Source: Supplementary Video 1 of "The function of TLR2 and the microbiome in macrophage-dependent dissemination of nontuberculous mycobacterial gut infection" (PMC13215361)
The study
The authors infect zebrafish larvae with two nontuberculous mycobacteria, Mycobacterium avium (MAC 101) and M. marinum (Mma20), by adding bacteria to the water or injecting them into the gut. They test what the receptor TLR2, the microbiome and macrophages do in the infection.

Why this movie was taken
It belongs to a control for the route of entry. To test whether bacteria can enter through undamaged skin, the authors blocked the head of larvae with agarose and immersed the larvae in bacteria for 1 day. The movie documents the condition of one larva with its head in agarose. It is a single greyscale transmitted-light view with no fluorescent marker shown. Genotype, exact age, whether bacteria are present in this recording, frame interval and scale are not stated; no clock or scale bar is visible in the first and last frames.

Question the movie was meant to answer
What is the condition of the larva while its head is held in agarose, judged by any movement or lack of it, and in which parts of the body?

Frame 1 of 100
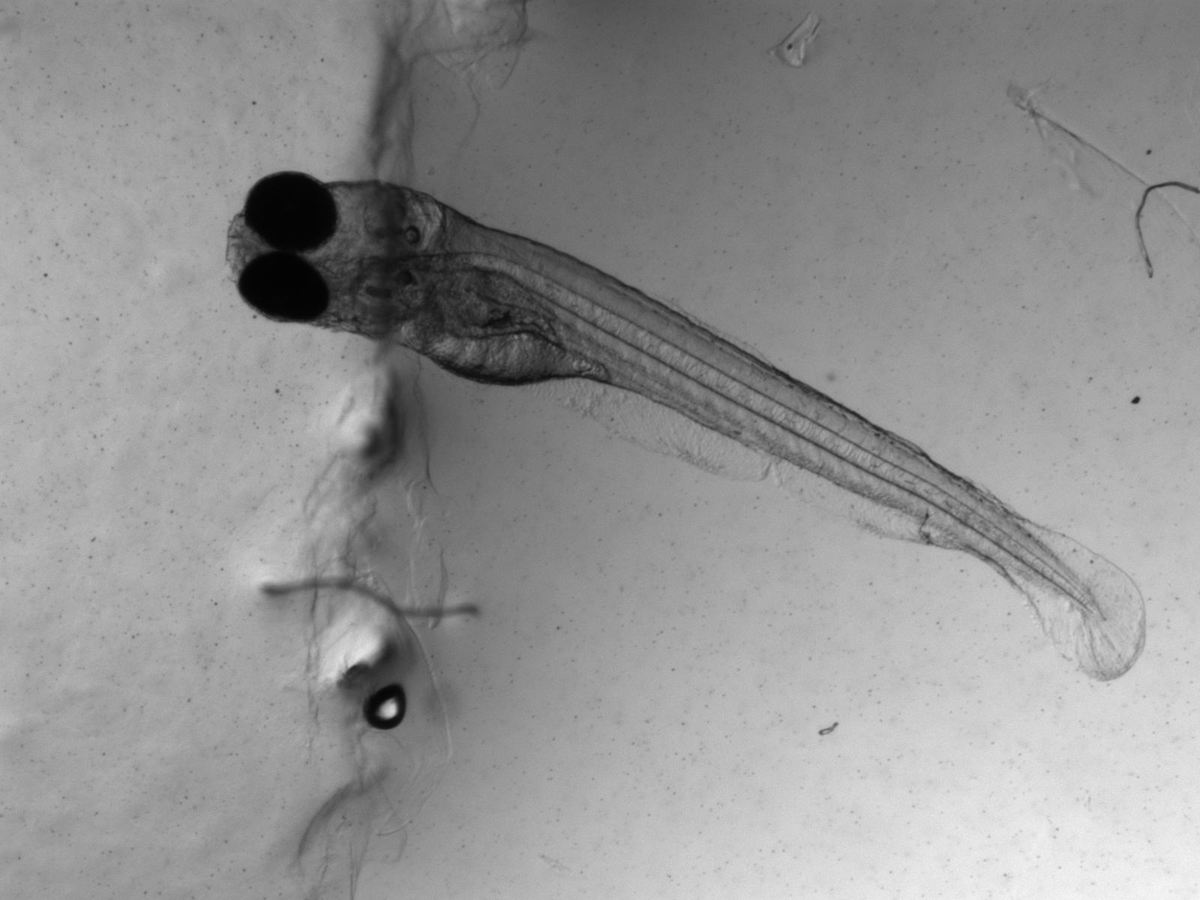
The system is a zebrafish larva in which agarose separates two possible routes into the body. The mouth normally delivers water, and any bacteria in it, to the gut, whereas the trunk and tail meet the water through a thin epidermis, a barrier of cells sealed by tight junctions. Here the gel encloses both eyes and the snout, and its edge crosses the back of the head near the ears, so the mouth should be blocked while the trunk, fin fold and tail remain exposed. Whether the gill openings and vent are sealed cannot be judged.

The control is meaningful only if the larva stays alive with its skin intact. Its heart should beat, its gut may contract, and its spinal circuits can drive the segmental muscles to bend the body around the notochord, with the tail free to swing.

At this moment the larva lies nearly straight, without a swimming bend. The trunk is still translucent, with a continuous notochord and distinct muscle, and the tail fin fold has a largely smooth outline; none of this suggests gross tissue breakdown. The eyes are pigmented but the body is pale, probably from a pigment mutation or treatment. One frame cannot distinguish rest, anaesthesia or death; heartbeat, blood flow or tail movement would.

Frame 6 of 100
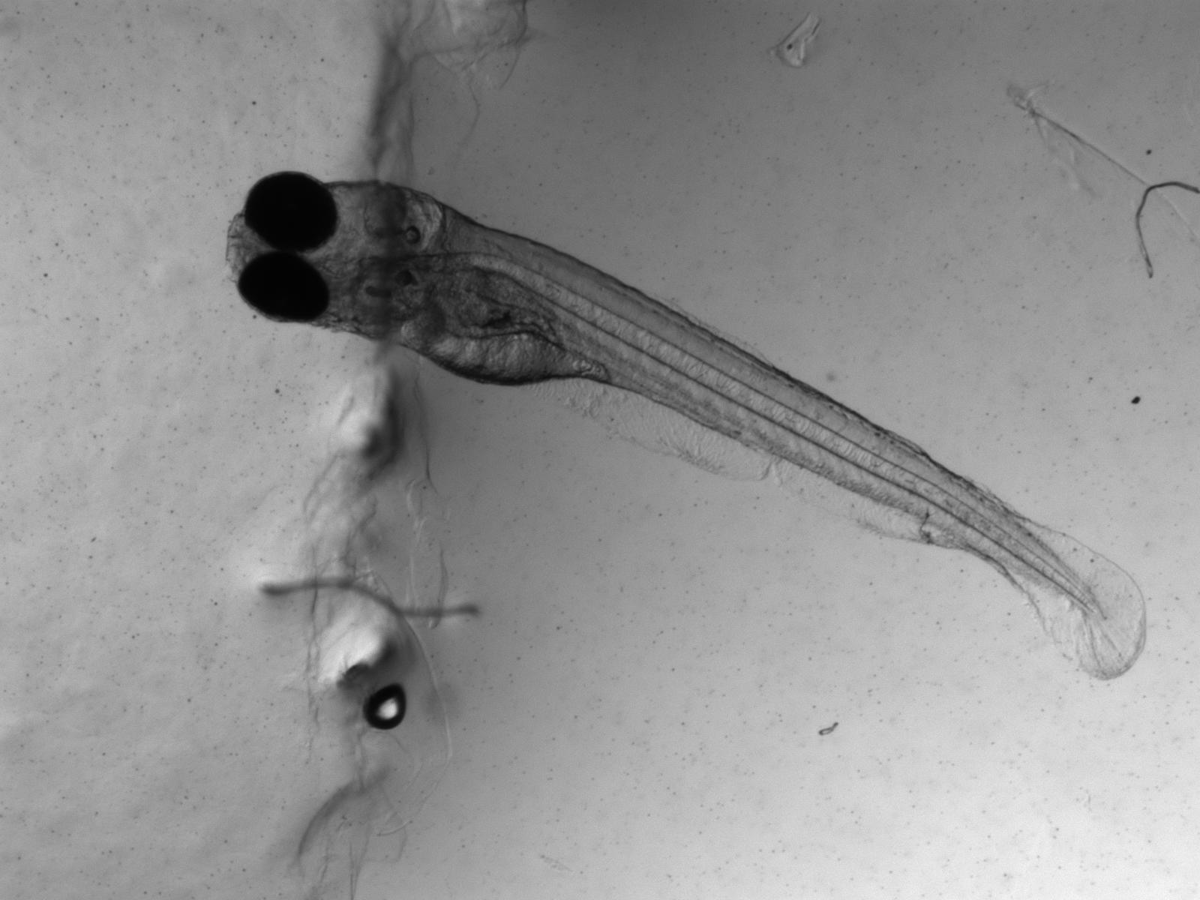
The larva's heart is probably already beating: tissue between the eye and the belly, beneath and just ahead of the gel edge, brightens and darkens in turn, peaking at frames 2 and 6. Two neighbouring spots change in opposite senses, as two heart chambers filling alternately would, though six frames are too few to establish a rhythm.

The skeletal muscles are not silent either. At frame 6 the flank just behind the gel edge, where the pectoral fin attaches, darkens abruptly. At frames 5 and 6 the free tail tip shifts toward the dorsal side by about a tenth of a percent of body length. The eyes stay fixed, so this is not a shift of the dish. A flick of the pectoral fin with a faint trunk contraction explains both changes, although the fin's outline is hard to follow here.

The trunk makes no swimming bend and the gut shows no travelling contraction. The trunk remains translucent and the fin fold unchanged, so there is no gross tissue breakdown.

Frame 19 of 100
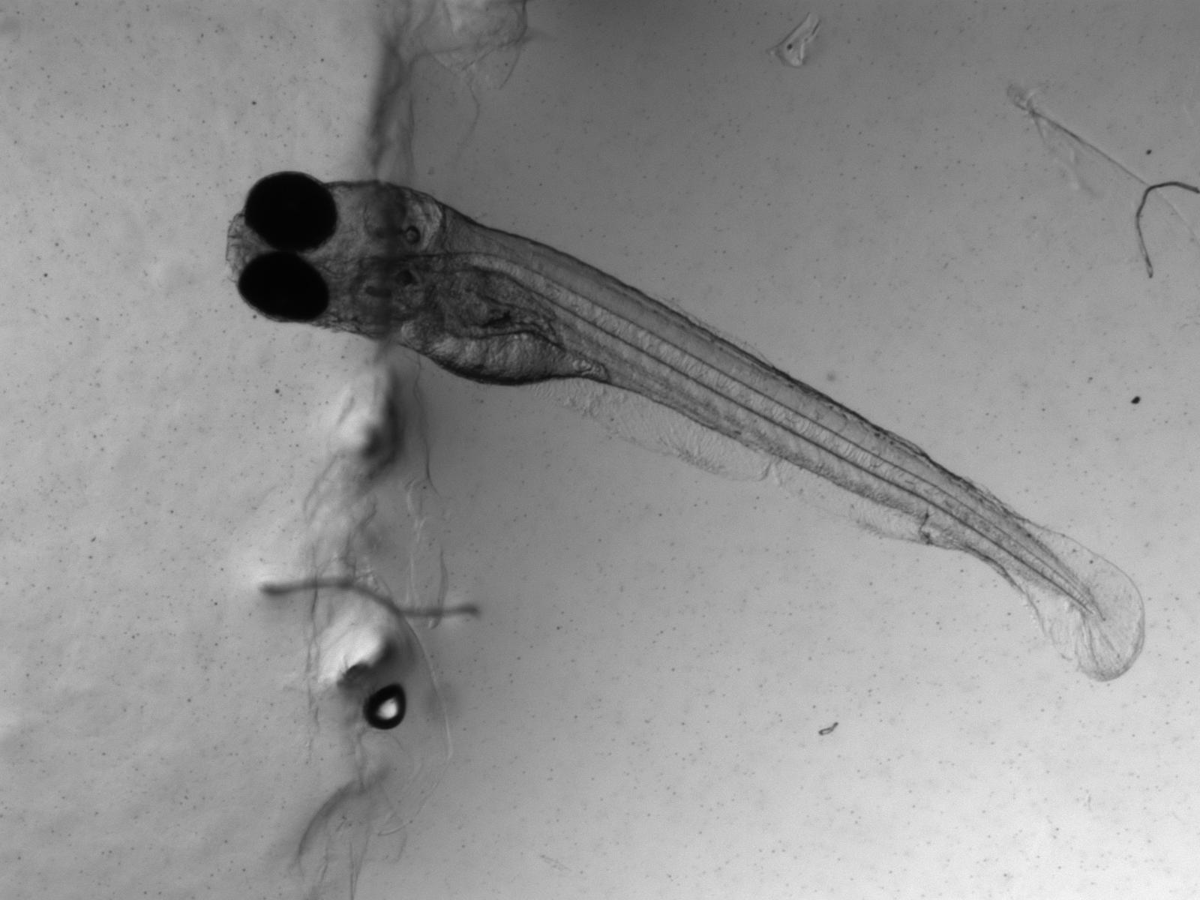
The larva's heart beats steadily. The tissue beneath the gel edge brightens at frames 9, 13, 16 and 19, every three or four frames, and a second spot beside it changes in the opposite sense. That regularity fits atrium and ventricle filling alternately, and the still outline of the head argues against breathing movements of the jaw.

The beat drives a circulation. While the body lies still, flickering contrast from passing blood cells picks out the vessels: the dorsal aorta along the ventral border of the notochord, a vein below it, and ladder-like intersegmental vessels crossing the muscle blocks toward the dorsal side. In the vein of the rear trunk, contrast shifts toward the head from frame to frame, as venous return should. Blood therefore reaches the tail tip and comes back.

The pectoral fin region returns to its resting appearance by about frame 8 and the tail tip settles back with it, which fits a brief flick followed by relaxation. No swimming bend or travelling gut contraction follows. The translucent muscle agrees with living tissue but does not prove the epidermal barrier is intact.

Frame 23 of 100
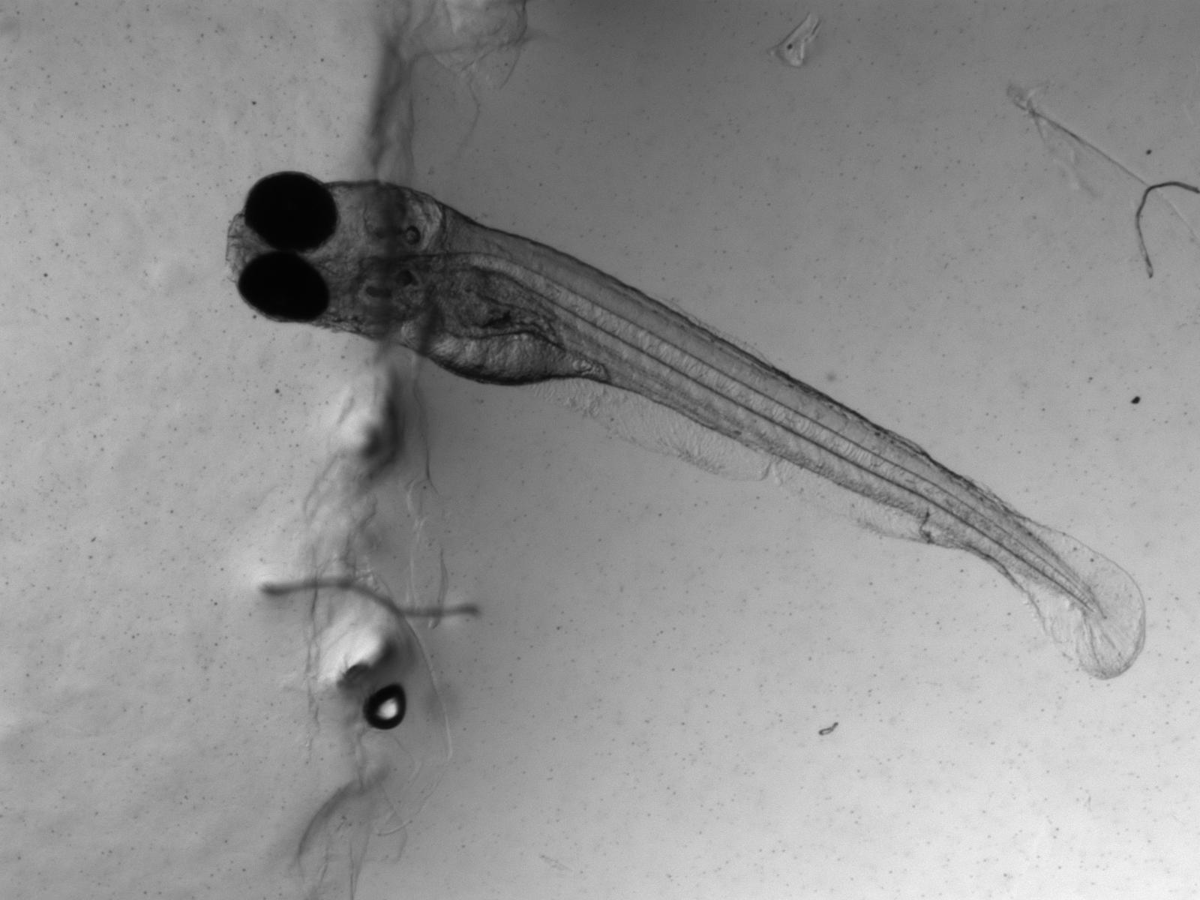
The larva now moves muscles of its own. At frame 23 the flank just behind the gel edge, at the base of the pectoral fin, darkens sharply in a single frame, and a fine bright line appears in the water beside it. This is probably a pectoral fin flick, and it begins inside a body that was still over the preceding frames. In the same frame the tail tip starts to shift toward the dorsal side, by about 0.15% of body length.

In zebrafish larvae, fin and trunk muscles are recruited together during slow swimming (PMC3281131), so a shared motor command is a natural explanation. A water current would have to strike the front flank and the tail at once. No bending wave passes down the trunk, so this is a small movement rather than a swim.

The heart, beneath the gel edge, keeps its rhythm with another bright phase at frame 22. The dark band at frame 23 lies farther back and is not part of that beat. The gut shows no travelling contraction, though its surroundings are nudged slightly by the movement.

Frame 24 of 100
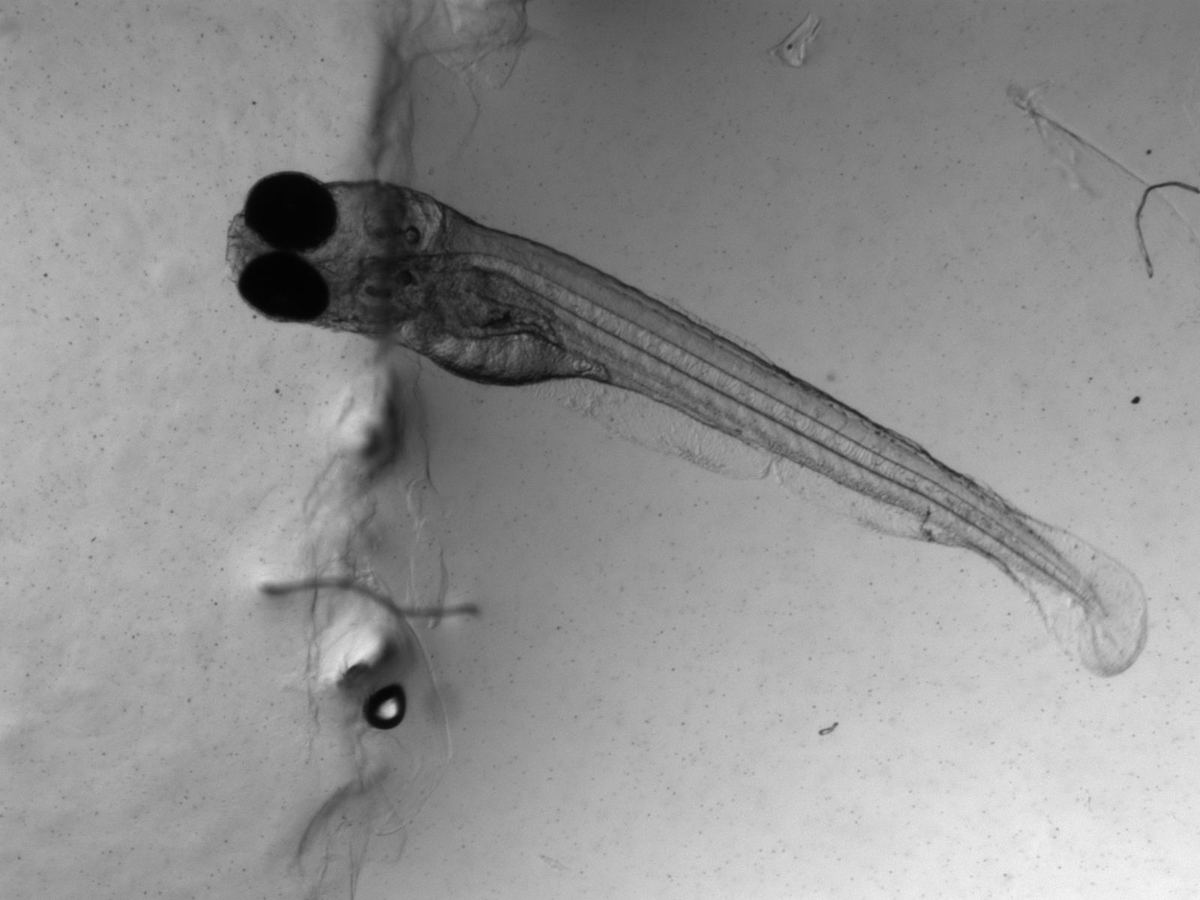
The larva's trunk muscles are probably contracting. The rear body shifts toward the dorsal side, by about 0.4% of body length at the tail tip and progressively less toward the front, while the eyes hold their place. The notochord borders and muscle texture also lose some sharpness, so the tail is moving fast, rolling or lifting.

The pectoral fin region darkened one frame earlier and is now almost back to its resting appearance, and the lower edge of the head within the gel is nudged slightly. Movement that involves the fin base, throat and trunk within two frames is hard to obtain from passive sway. Coordinated muscle activity is therefore the better reading, although the signal from the spinal cord cannot be seen and no bending wave travels down the body.

The heart region beneath the gel edge is in the dark phase of its three-to-four-frame cycle. The brightening farther back belongs to the fin, not the heart. The gut shows no travelling contraction.

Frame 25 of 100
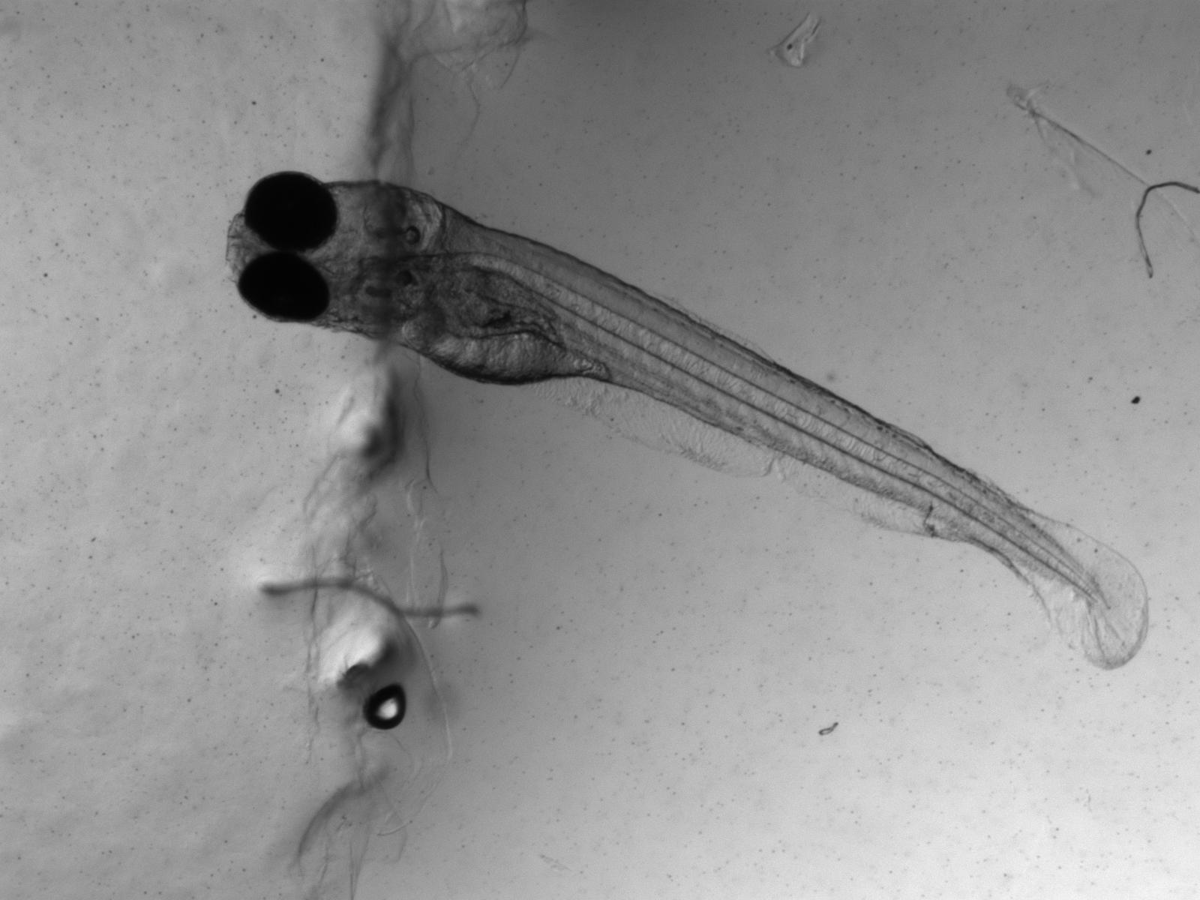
The larva's movement reaches a strong point: the tail tip now lies about 1% of body length toward the dorsal side, more than twice its shift one frame ago. The rear trunk follows by less, the front trunk by only about a tenth as much, and the belly edge is just perceptibly moved. The eyes do not move. The displacement therefore builds smoothly from the gel-held head to the free tail, as expected for a flexible notochord fixed at one end.

The flank at the pectoral fin base darkens again, more weakly than two frames earlier, suggesting a second fin flick while the trunk is displaced. Paired fin and trunk action makes muscle contraction the likely cause rather than slow drift in a current. Because the trunk is seen partly side-on, much of a left-right bend could lie along the line of sight, and the sharper folds in the fin tip fit some roll or lift. No travelling wave is visible, so this is not a full swim.

The heart brightens again on its usual cycle, so cardiac rhythm continues through the movement.

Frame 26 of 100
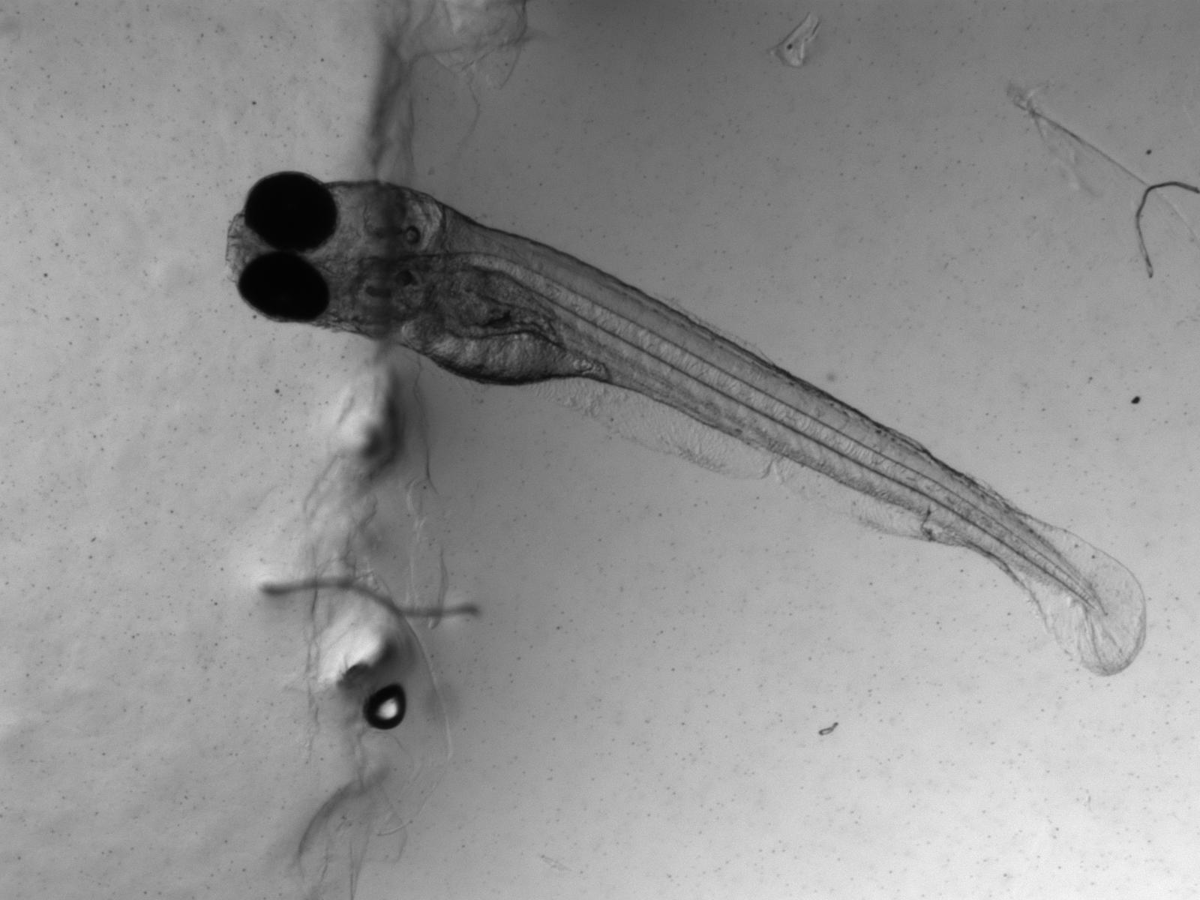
The larva's tail reverses. The fin tip and the end of the notochord swing back toward the ventral side, undoing more than half of the dorsal shift within one frame. The displacement again fades toward the front, and the eyes stay anchored in the gel.

The flank at the pectoral fin base returns almost to its resting appearance at the same time. Fin and tail therefore relax together, which fits the end of one coordinated muscle contraction. The stiff, fluid-filled notochord may then spring the tail back, or muscles on the opposite side may begin to pull. The rear notochord borders look darker and the fin folds somewhat different, so some roll is probably involved. Water rocking the compliant tail could also reverse it, but would not account for the change at the fin base.

The bend is not followed by a wave travelling down the trunk, so this is a twitch rather than swimming. The heart region beneath the gel edge keeps cycling, and the gut shows no travelling contraction.

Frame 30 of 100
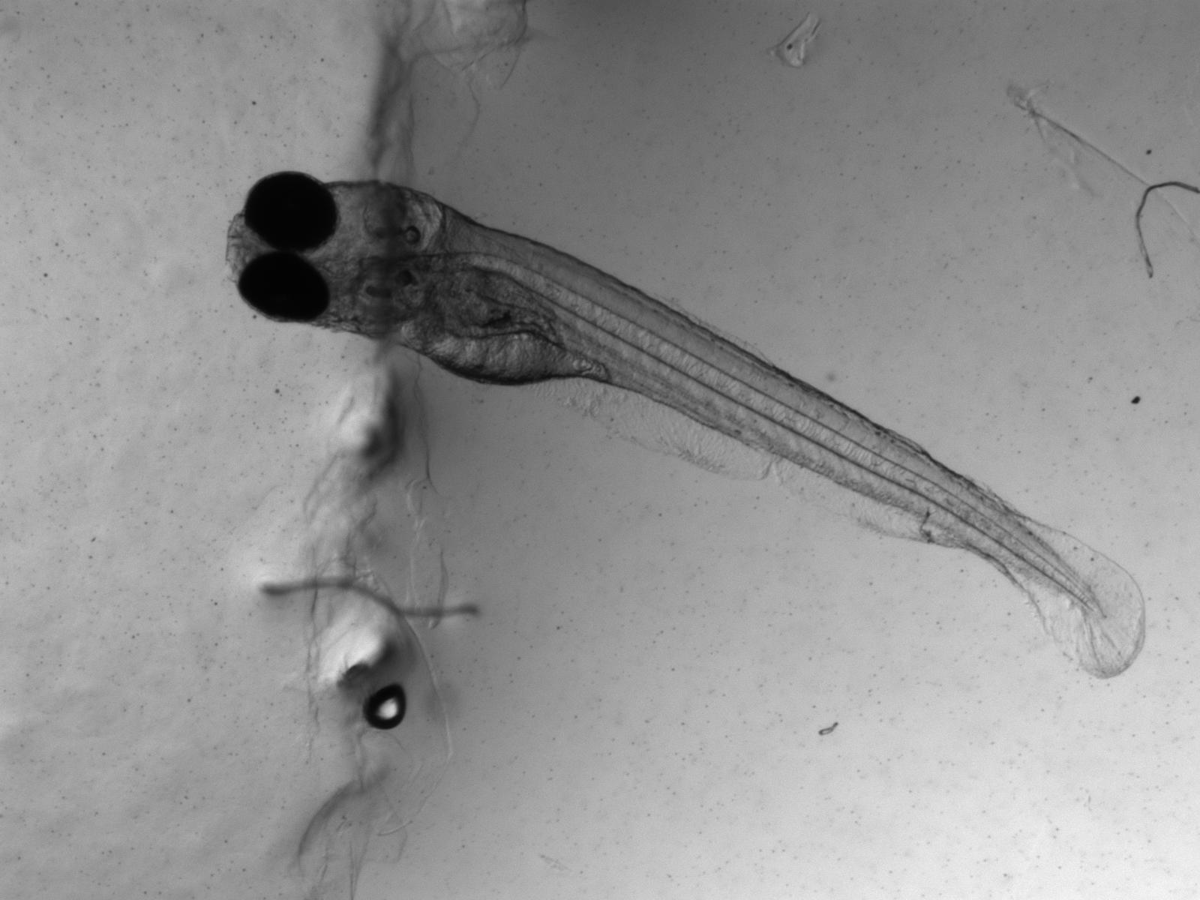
The larva's tail is settling rather than beating. After the reversal, the fin tip and the end of the notochord creep further toward the ventral side, most of it in the first frame or two, until about four fifths of the original swing has been undone. The eyes hold still, and the pectoral fin region is quiet.

A slowing return without overshoot is what a relaxing tail should do: the stiff notochord and stretched tissues pull it back toward its resting line while water damps the motion. This makes active pulling by opposing muscles less likely for this phase. Since the swing itself came with activity at the fin base, it is best explained as a brief contraction that has now ended.

No second stroke follows, so there is no rhythmic swimming. The heart keeps beating beneath the gel edge, brightening again at frame 29, and the gut shows no travelling contraction. The larva is thus alive and at rest between small movements.

